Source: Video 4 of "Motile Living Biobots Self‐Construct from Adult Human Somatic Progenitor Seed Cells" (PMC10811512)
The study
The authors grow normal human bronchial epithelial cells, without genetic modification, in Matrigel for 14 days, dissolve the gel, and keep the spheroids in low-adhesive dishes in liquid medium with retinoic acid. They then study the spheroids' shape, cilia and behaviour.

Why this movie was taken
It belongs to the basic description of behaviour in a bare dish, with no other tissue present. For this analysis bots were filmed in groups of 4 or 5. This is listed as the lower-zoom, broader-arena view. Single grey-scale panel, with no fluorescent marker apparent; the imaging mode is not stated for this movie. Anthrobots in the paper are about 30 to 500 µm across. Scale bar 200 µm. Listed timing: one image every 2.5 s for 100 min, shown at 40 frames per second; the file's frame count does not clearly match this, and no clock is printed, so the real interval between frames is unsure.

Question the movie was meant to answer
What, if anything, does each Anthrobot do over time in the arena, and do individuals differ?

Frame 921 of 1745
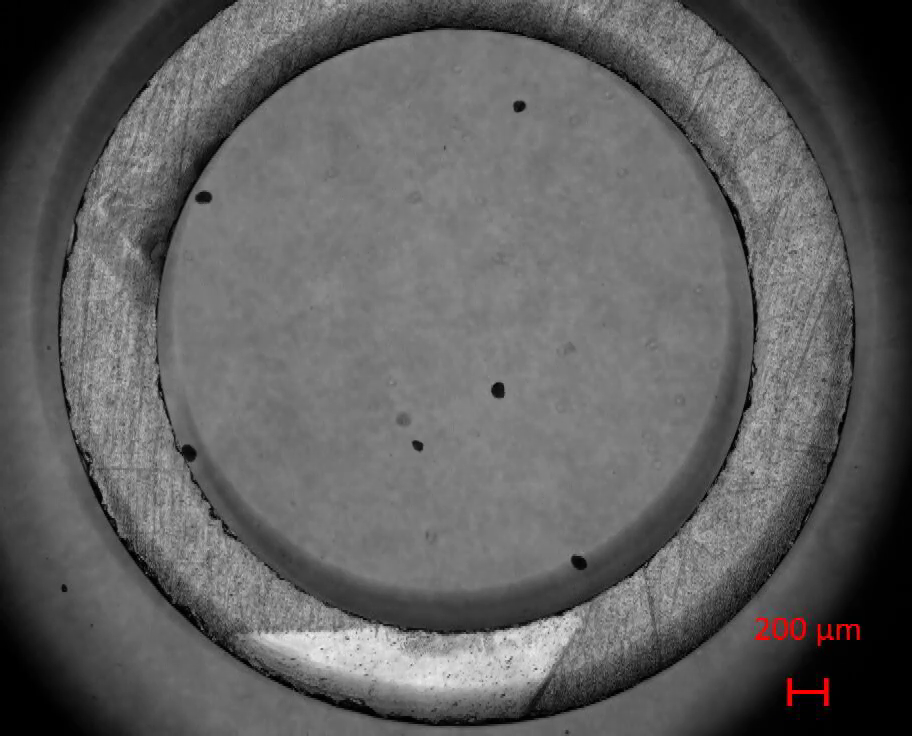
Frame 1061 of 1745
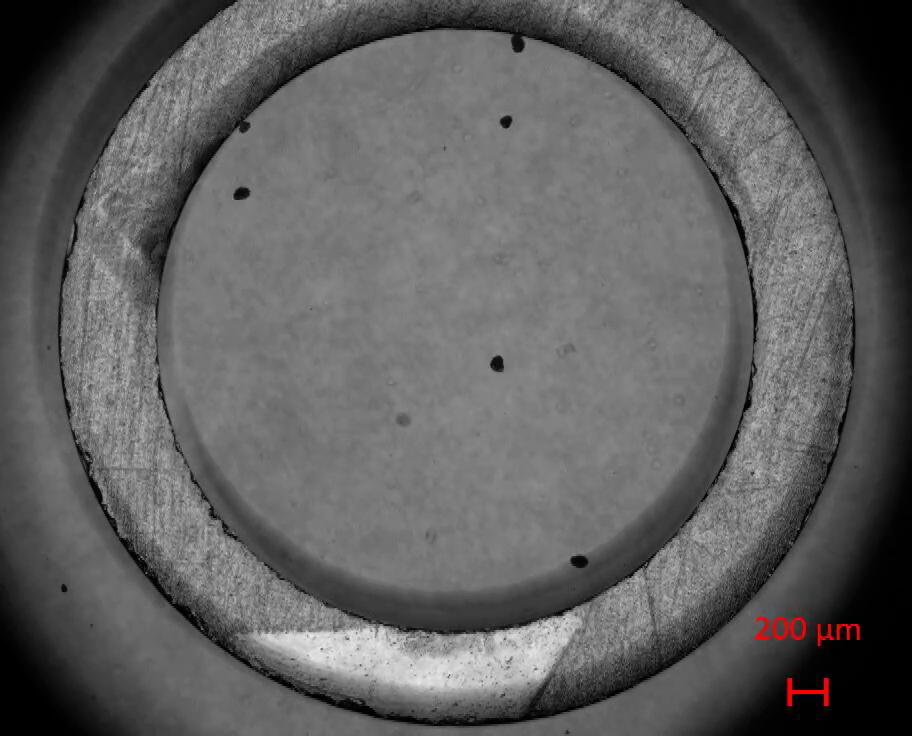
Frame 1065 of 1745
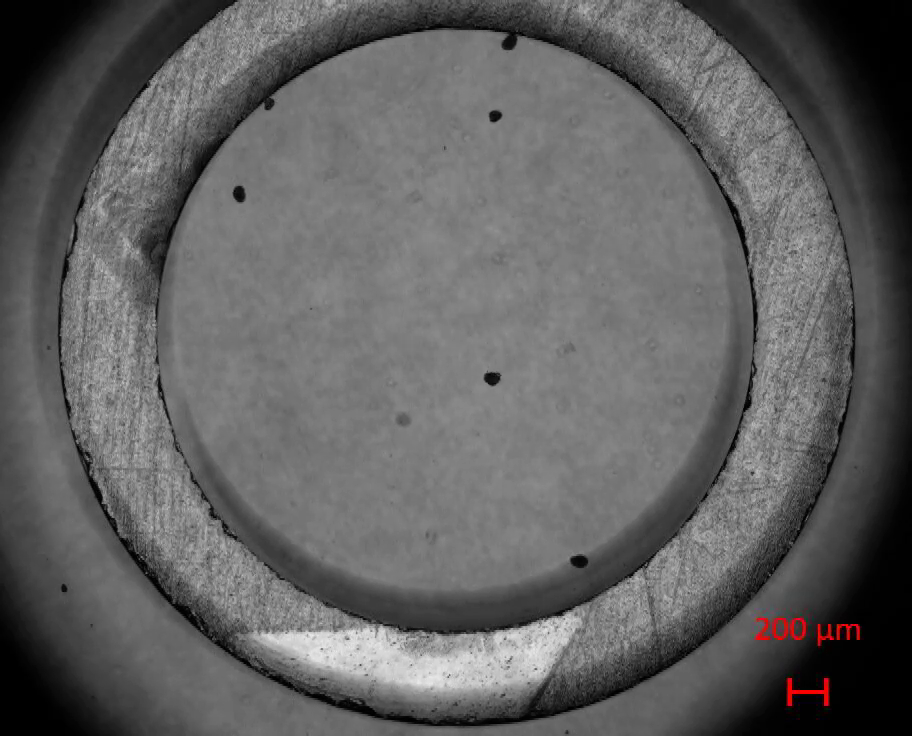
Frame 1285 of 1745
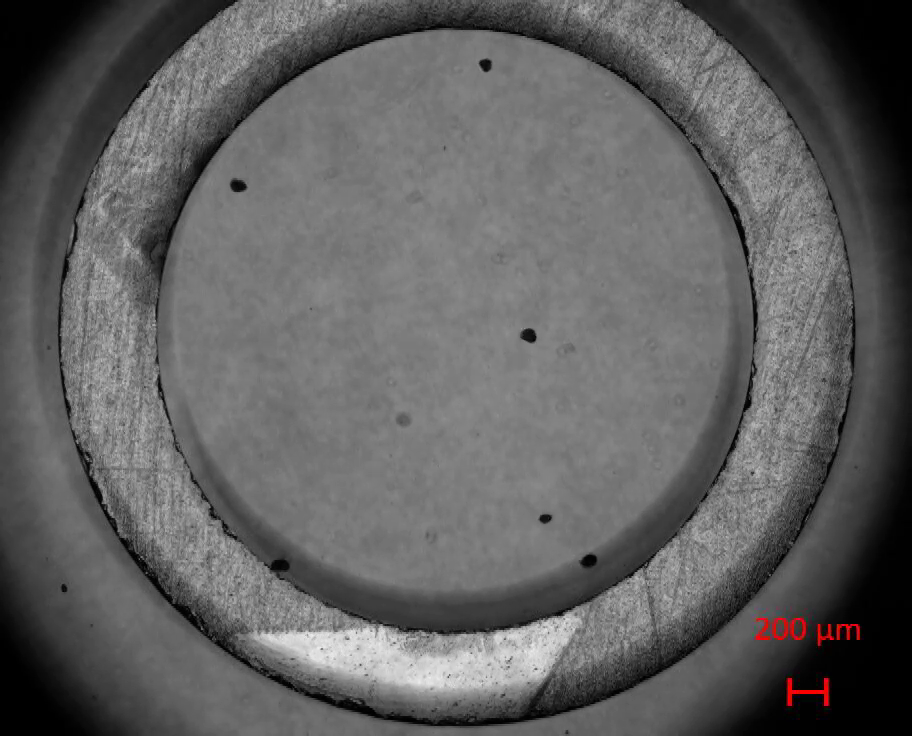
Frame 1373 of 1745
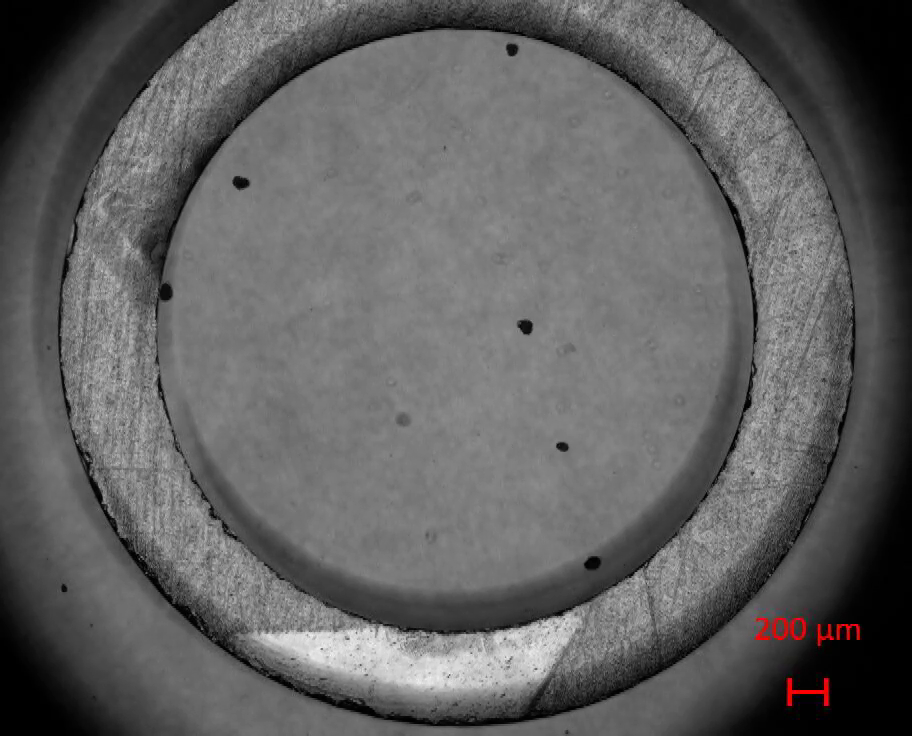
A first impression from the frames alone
The wall-follower's free path goes from an almost straight crossing to tight clockwise loops. Seen: after contact at about frame 706 it crosses from the lower left edge to the upper right edge by about 751. Start and end points lie about 3 mm apart, and its pace of about 30 µm/s leaves little spare path, so that run was nearly straight. At frames 907-937 it sweeps a clockwise arc. From 1174 it loops clockwise about 750, then 500 µm wide at about 37 µm/s and stays off the wall for some 200 frames. A steady turning bias merely hidden by the wall does not explain the straight crossing. Inference: curvature rose between excursions, or depends on swimming height, body tilt or the contact that launched it. Straight runs return it to the edge quickly, whereas tight loops keep it away, so curvature could decide whether a bot looks like a wall-follower.

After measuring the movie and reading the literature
Wall-following bot's swimming curve changes between trips
One small ball of human airway cells, which left the dish wall five times after touching neighbours, swam off on a clearly different curve in each of the four trips that could be measured, from nearly straight to tight clockwise loops; what changed its turning is not known.

A small airway-cell bot creeps clockwise round the dish wall and now and then crosses the open floor. The first reader saw one nearly straight crossing and later loops. Tracking confirms this: the curvature differs in 4 of 4 measurable trips of one bot (a fifth was too short). Why it differs is untested, since no bot was filmed alone before and after contact and neither height nor cilia can be seen.

The bot keeps its identity: its outline matches itself between trips 1, 3 and 5 (0.995-0.998) better than any other bot (0.978 at most). Curvature (plus is anticlockwise) was +1.14 /mm at 247-256 from four points near the wall, +0.38 on the 3.1 mm crossing at 709-748, -1.25 at 910-934, and -2.1 rising to -4.0 then easing to -3.0 over 9.7 clockwise turns at 1177-1378. None of 55 equally long pieces of the last trip comes near the crossing. The anticlockwise bend of the crossing is weak and partly coincides with passing a neighbour, so 'nearly straight' is the safe description and a sign reversal in this bot is only likely.

All five departures follow contact with a neighbour on the wall; at least one further contact, at 499-508, failed to dislodge it. Tight loops kept the bot in open water for about 200 frames, but once it met the wall it stayed for 1.17 laps to the end. Curvature alone therefore does not decide wall-following.

In the straight, arcing and looping trips the outline sits the same way relative to heading and is not mirrored, which speaks against a roll-over there. The first short trip does not fit: its axis lay at a different angle to heading. Contrast and area show no height change, a weak test.

Two other bots in the movie turned in opposite senses early and late, with identity by area and exclusion; at least two others kept theirs. In Video S3 the three cleanest loopers kept their sign, but one track drifted fivefold and one may have reversed. Reset by contact and slow drift both remain open; curvature also changed within the last trip.

The paper already reports switching between straight and circular movement and suggests collisions. Its gyration index appears to carry no direction and I found no mention of handedness. This is a new detail of known switching, and a caution against reading movement type from body shape alone (Figure 4).

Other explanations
1. Slow drift in the bot's own turning bias, contact incidental. For: the order +1.14, +0.38, -1.25, -2 to -4; fivefold drift in one S3 track. Against: partly reverses late in the last trip. About 0.3.
2. Swimming height or tilt. For: circling near a surface is known to depend on it. Against: area, aspect (0.76) and peak contrast are similar across trips 3-5, a weak test without z. About 0.2.
3. Body rolled over. Against, trips 3-5: heading-aligned outlines match at 0.994-0.998, mirror 0.92-0.94. Trip 1 goes the other way: its long axis lies +14° from heading, against -17 to -25° later, and its aligned outline fits the mirror better (0.984 against 0.962), but from 2 frames; the rotation-free test says not mirrored (0.997 against 0.990). So trip 1 swam with a different axis-to-heading angle, and posture change is excluded only for trips 3-5. About 0.05. For the larger bot the aligned outline is mirrored (0.982 against 0.798) but the rotation-free test does not separate a flip (0.991 same, 0.988 mirror): cannot tell.
4. Swapped identity or tracking fault: area and outline match. Below 0.03.
5. Trip 3 bend is deflection by the central bot. Possible; that trip is then straight, and the contrast with trip 5 stands.
6. 'Curvature decides whether a bot looks like a wall-follower.' Tight loops did keep it off the wall for about 200 frames, but after ending at about -3 /mm it re-attached at 1381 and stayed 1.17 laps to the end at the wall's own -0.68 /mm. Not sufficient.

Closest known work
Nearest opened: PMC10811512, the source itself: pooled type switching and collisions. Left as new: the trip-by-trip signed curvature of one identified bot.
PMC12376695 (opened, keyword passages): same straightness and gyration indices over Anthrobot life; my search words found no direction reversal.
PMC12467051 (opened, keyword passages): airway CiliaBots whose path curvature is set by arrangement of spheroids with motile or immotile cilia; compares designs, not one body over time.
Abstract or opening only: PMC4438609 (bacterial circling direction depends on surface properties), PMC6336149 (model circle swimmers following obstacles), PMC7468299 (rollers with spontaneous handedness), PMC10191443 (Quincke roller orbits and flips); none concerns airway bots.

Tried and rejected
Roll-over in the small bot: not supported for trips 3-5; trip 1 ambiguous. Identity swap: rejected by area and shape. Height: no difference in contrast or area, not decisive. First automatic track of the last trip lost the bot and was replaced by unique small detections. Global linking broke that trip too and was not used for it. S3 tracks with 19-31% of turns above 150° were discarded as aliased. Roll-over of the larger bot looked strong in heading-aligned images but was not upheld by the rotation-free test.

